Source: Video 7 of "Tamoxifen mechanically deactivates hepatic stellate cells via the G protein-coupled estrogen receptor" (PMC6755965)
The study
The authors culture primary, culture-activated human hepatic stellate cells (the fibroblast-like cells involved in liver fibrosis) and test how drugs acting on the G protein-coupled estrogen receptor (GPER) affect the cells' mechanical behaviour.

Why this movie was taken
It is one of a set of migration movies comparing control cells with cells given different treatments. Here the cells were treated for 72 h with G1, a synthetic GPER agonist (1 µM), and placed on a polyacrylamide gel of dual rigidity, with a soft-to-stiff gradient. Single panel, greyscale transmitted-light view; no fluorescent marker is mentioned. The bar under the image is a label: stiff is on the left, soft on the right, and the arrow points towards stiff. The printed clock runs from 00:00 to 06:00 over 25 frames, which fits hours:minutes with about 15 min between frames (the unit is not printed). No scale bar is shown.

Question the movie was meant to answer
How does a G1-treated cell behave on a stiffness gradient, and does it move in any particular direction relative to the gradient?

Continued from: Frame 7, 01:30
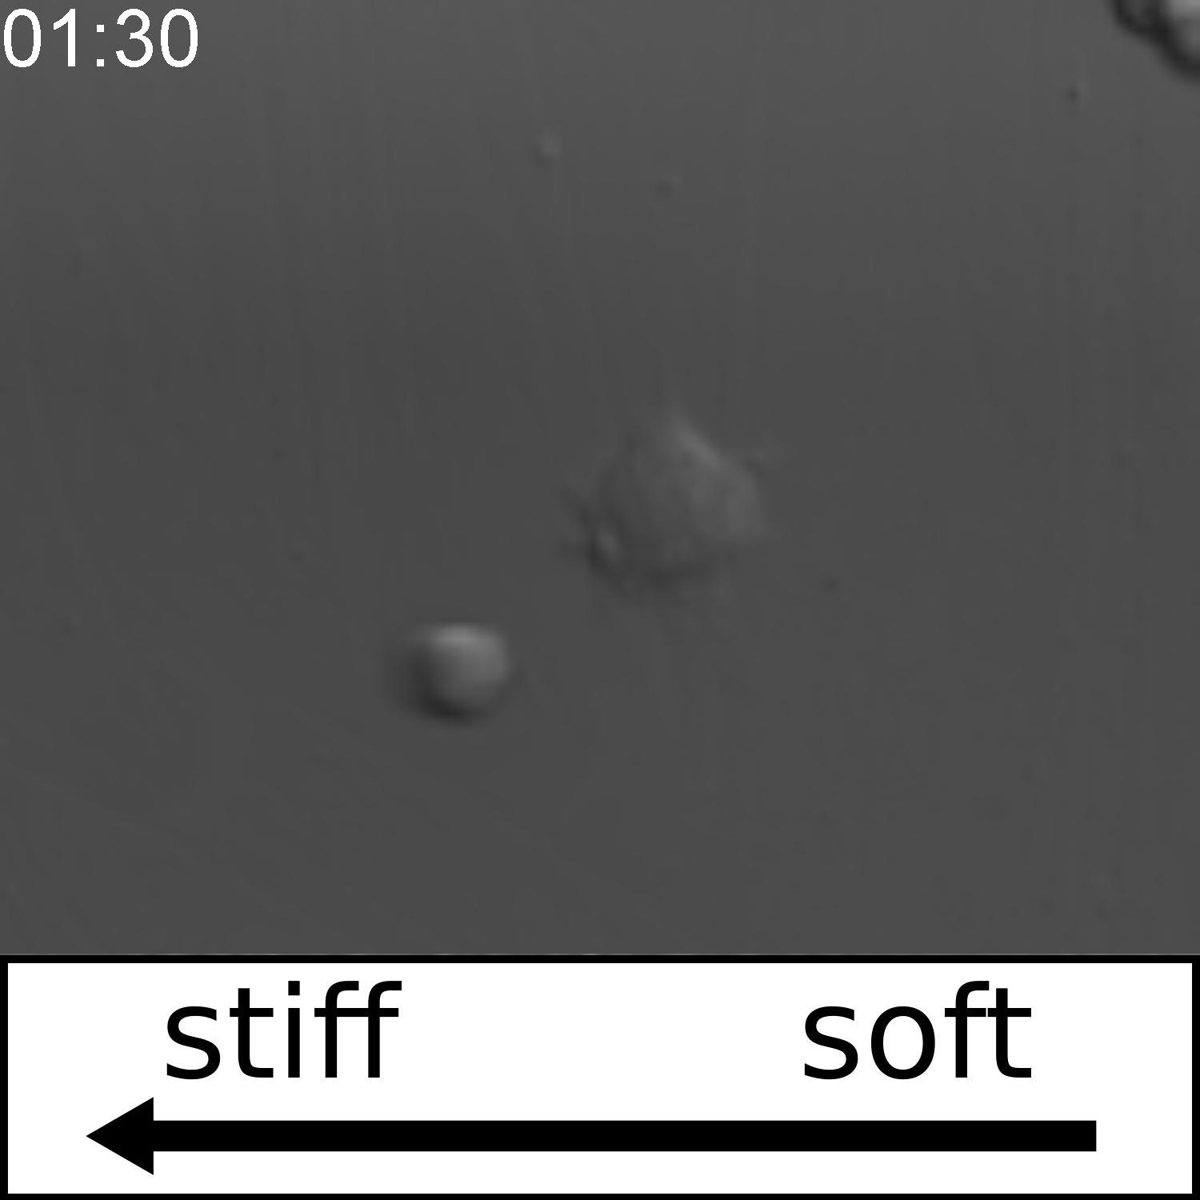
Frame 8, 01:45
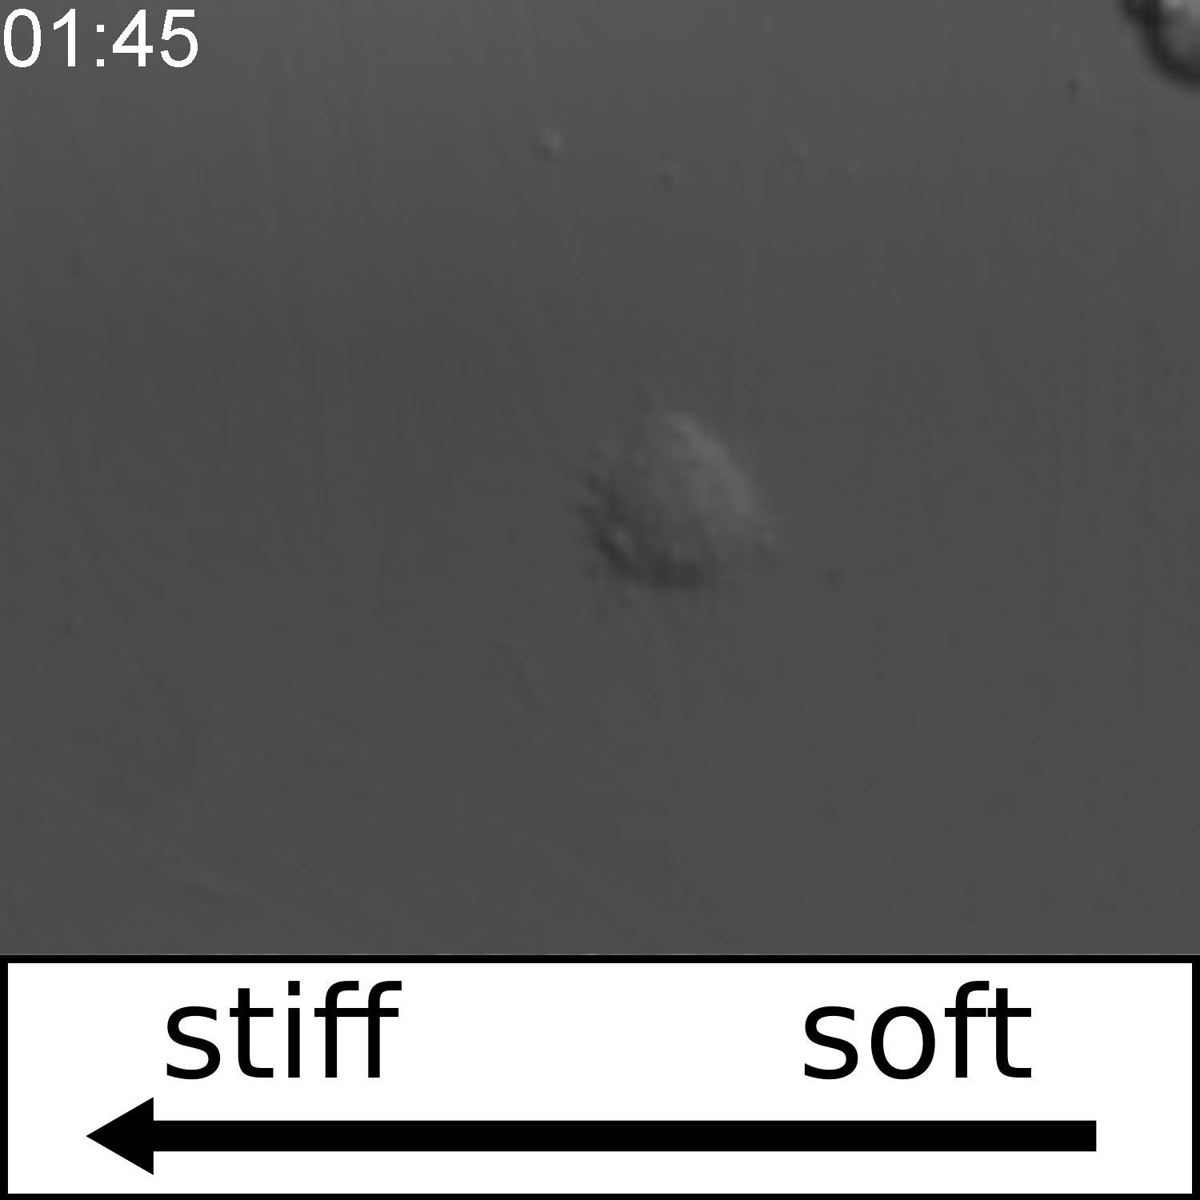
The G1-treated cell is holding its ground, turning over its edge without committing to a direction. Its footprint is almost unchanged relative to the gel marks, so neither a net advance nor rear release occurred. The blunt corner pointing across the gradient has rounded off, so if it was an anchor under tension, it did not last. The stiff-facing margin still carries the densest fringe of fine processes, now shorter and more evenly spaced, while the small process on the soft-facing side has gone and another lies farther along that edge. Actin-based probing therefore continues with a bias toward stiffness, but the cell has probably not built a lasting front and rear. Its relief has returned slightly, so flattening has paused, although sharper focus may contribute.

The smooth round cell has vanished within 15 min, leaving no attached remnant. This supports its having been loose and drifting, and it tells us nothing about durotaxis.

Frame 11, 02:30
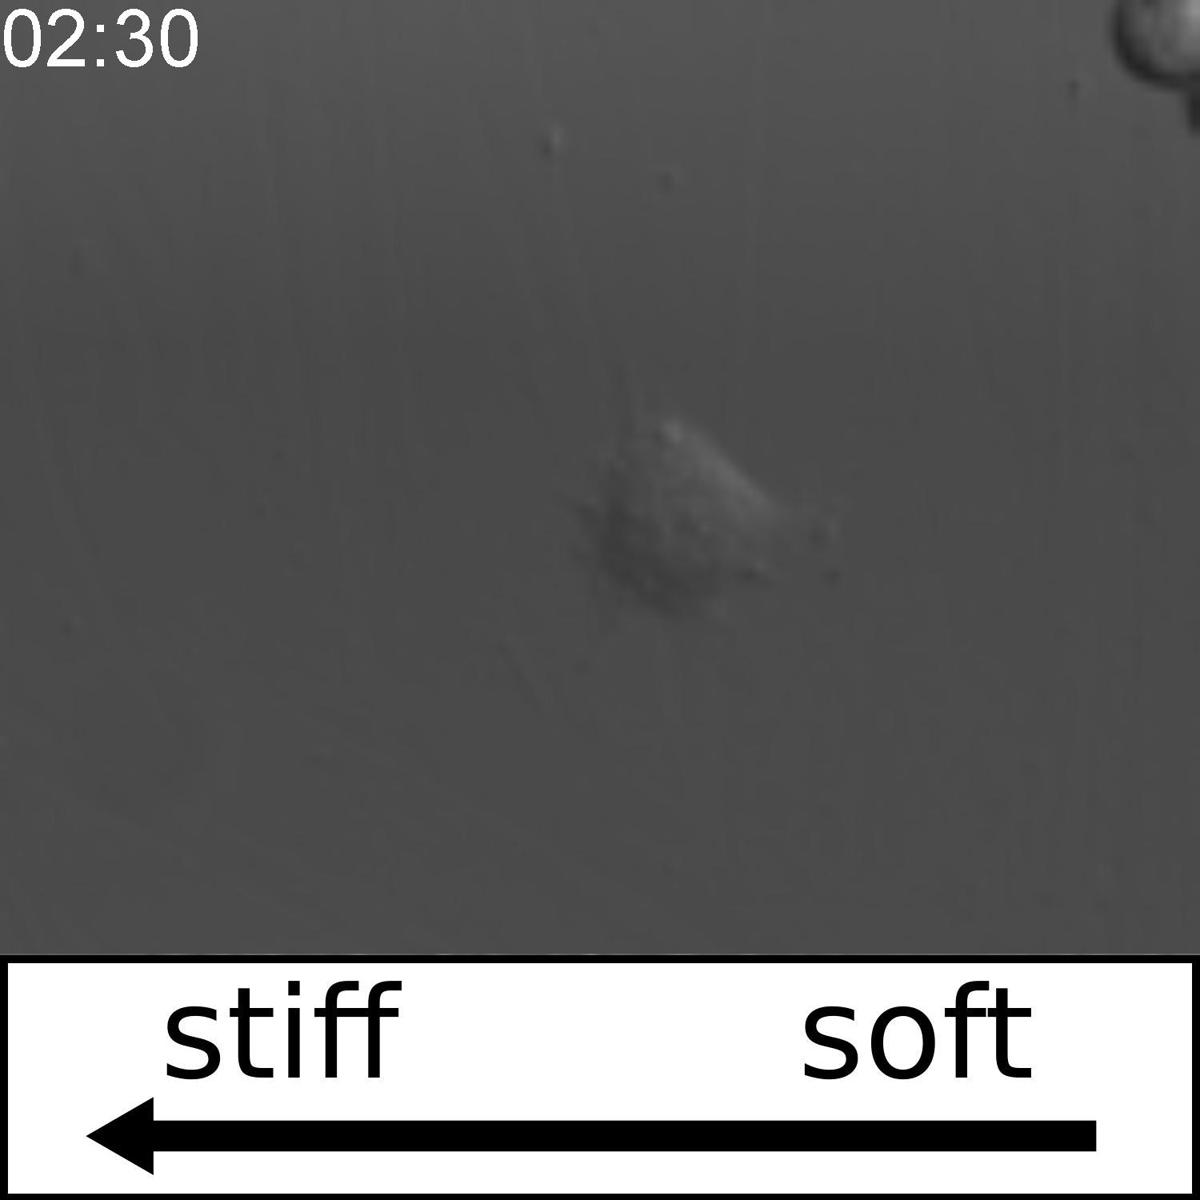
The G1-treated cell is now testing the soft side as actively as the stiff side, so its early protrusive bias has weakened. By 02:00 it had sent several fine processes toward soft, a ragged projection across the gradient and a thin process diagonally toward stiff. Most were indistinct or gone by 02:15, though softer focus may hide some. By 02:30 its soft-facing end had tapered into a corner with small processes beyond it, while short spikes remained on the stiff-facing side.

The margin between that corner and the one pointing across the gradient has become straight. In other adherent cells, contractile actin drawn between two adhesions gives this shape, so the cell probably retains some tension despite G1. A round outline inside, clearest at 02:00–02:15, is probably the nucleus showing through the thinned cell.

Against steady gel marks, the stiff-facing edge has gained nothing; growth is toward soft and across the gradient. This is continued spreading, not durotaxis.

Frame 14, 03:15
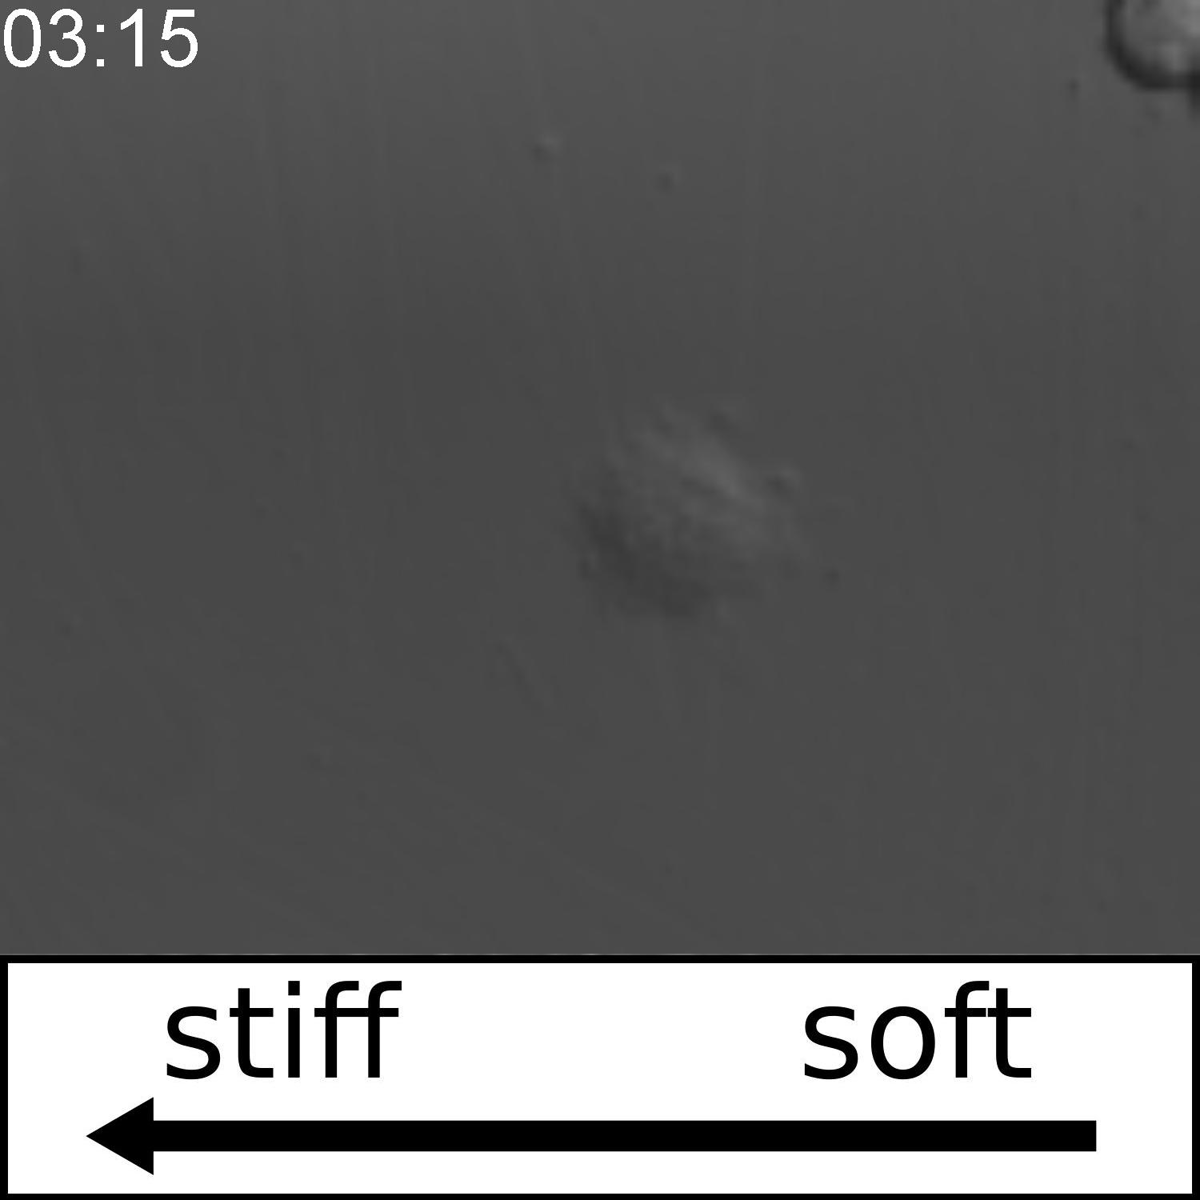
The G1-treated cell has lost the angular shape it was building and returned to a rounder, evenly spread form without migrating. At 02:45 its straight margin still stood between a projection across the gradient and small processes toward soft. By 03:00 both corners had blunted and the margin had bowed outward, and by 03:15 low folds and knobs extended beyond the old line. The adhesions at those corners probably let go or the actin between them slackened, allowing the edge to protrude again. Faint streaks parallel to the former margin may be remnant actin bundles or membrane folds. Short-lived tension fits reduced myosin activity after G1, but also ordinary adhesion turnover.

The stiff-facing spikes are now less distinct, and that edge has barely moved against the gel marks; a brief displacement at 02:45 was shared by the whole field. The cell still lacks a lasting front. One speck I counted among the soft-side processes at 02:30 has stayed put and is probably a gel mark.

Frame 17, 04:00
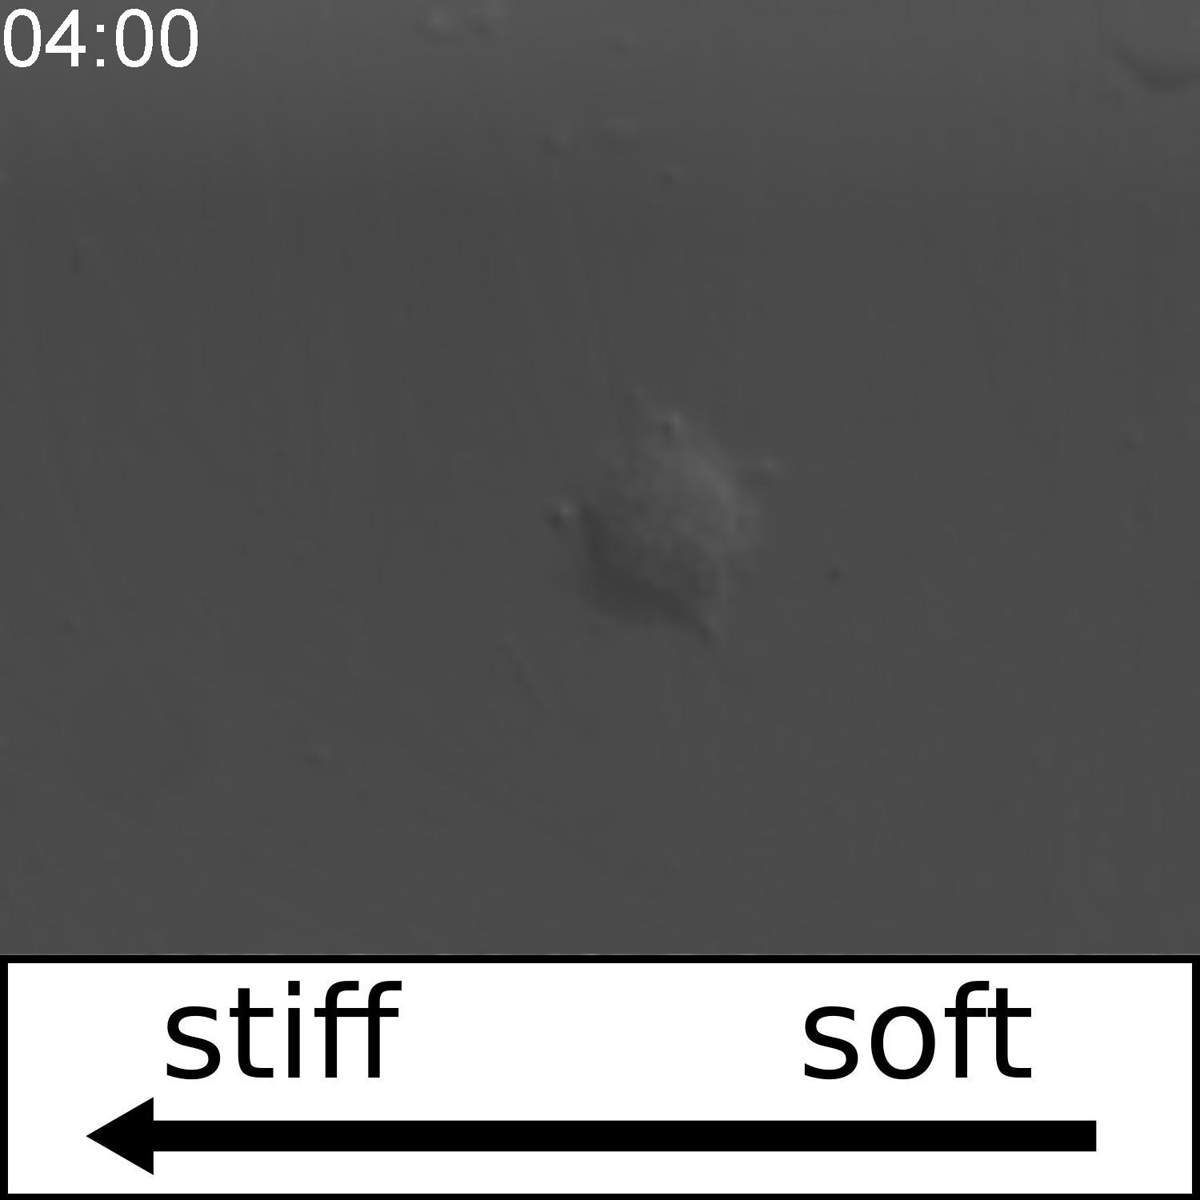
The G1-treated cell is now contracting, and for the first time its soft-facing edge has clearly withdrawn. At 03:30 the margin facing across the gradient pulled in and the body was nearly round. By 03:45 thin processes had returned there, while the soft-facing side had shortened. By 04:00 that edge sat farther from a steady gel mark, by roughly a fifth of the cell's width. Soft-side adhesions probably released and actomyosin drew the edge in, leaving a small process beyond it. Sharp corners now point both ways across the gradient, with straighter margins beside them, so the slackening at 03:15 was temporary and G1 has not abolished tension.

The stiff-facing edge has held its place, gaining only a small knob. The cell's centre has therefore edged toward stiffness through shrinkage at the soft side, not through a new front, and this could still be local adhesion turnover instead of durotaxis.

The soft-side neighbour has dropped out of view at 04:00 together with a shift of the gel marks in its strip of the field, so its disappearance is not evidence of flattening or departure.

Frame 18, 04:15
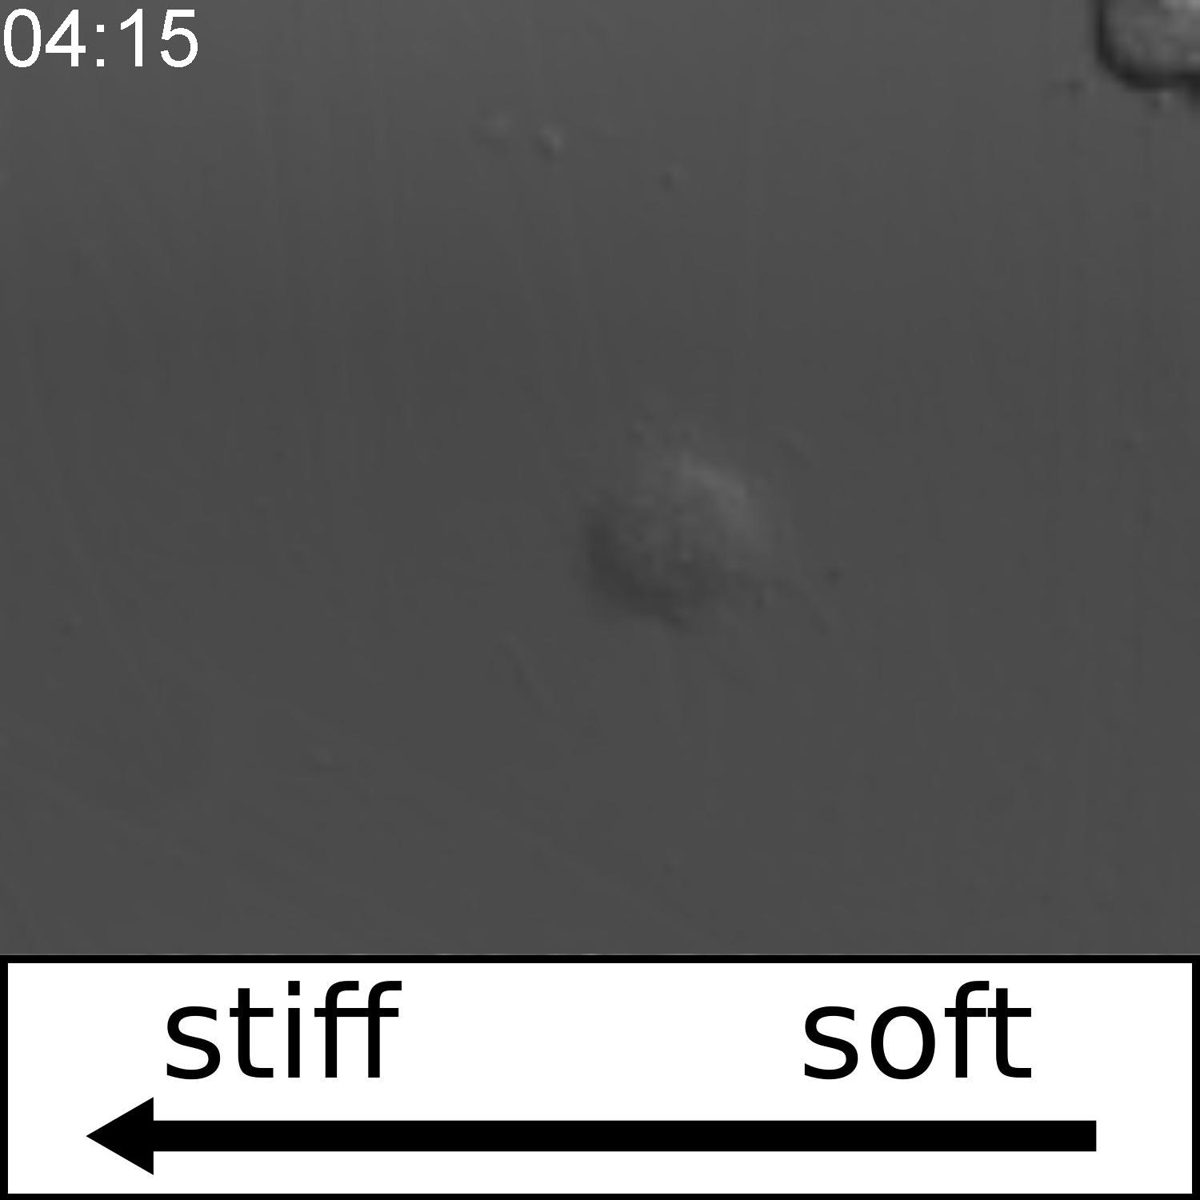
The G1-treated cell has relaxed again, and last interval's withdrawal from the soft side has not become a step toward stiffness. Both sharp corners pointing across the gradient have blunted and the margins between them have bowed outward, so the tension seen at 04:00 lasted only about one frame. The adhesions holding those corners probably released or slackened. The small knob on the stiff-facing side has gone while the edge behind it holds its place, so that probe probably failed to anchor.

On the soft-facing side, a faint, ragged margin now reaches back toward the steady gel mark, as if a thin protrusion were recovering the lost ground. The contraction therefore looks like local adhesion turnover, not rear retraction. Such cycling could reflect poorly sustained myosin tension after G1, but force is not measured here.

The neighbour is back in view at the soft-side edge, still strongly domed and with its stiff-facing edge where it was at 03:45. It has therefore probably stayed in place, and it remains out of contact.

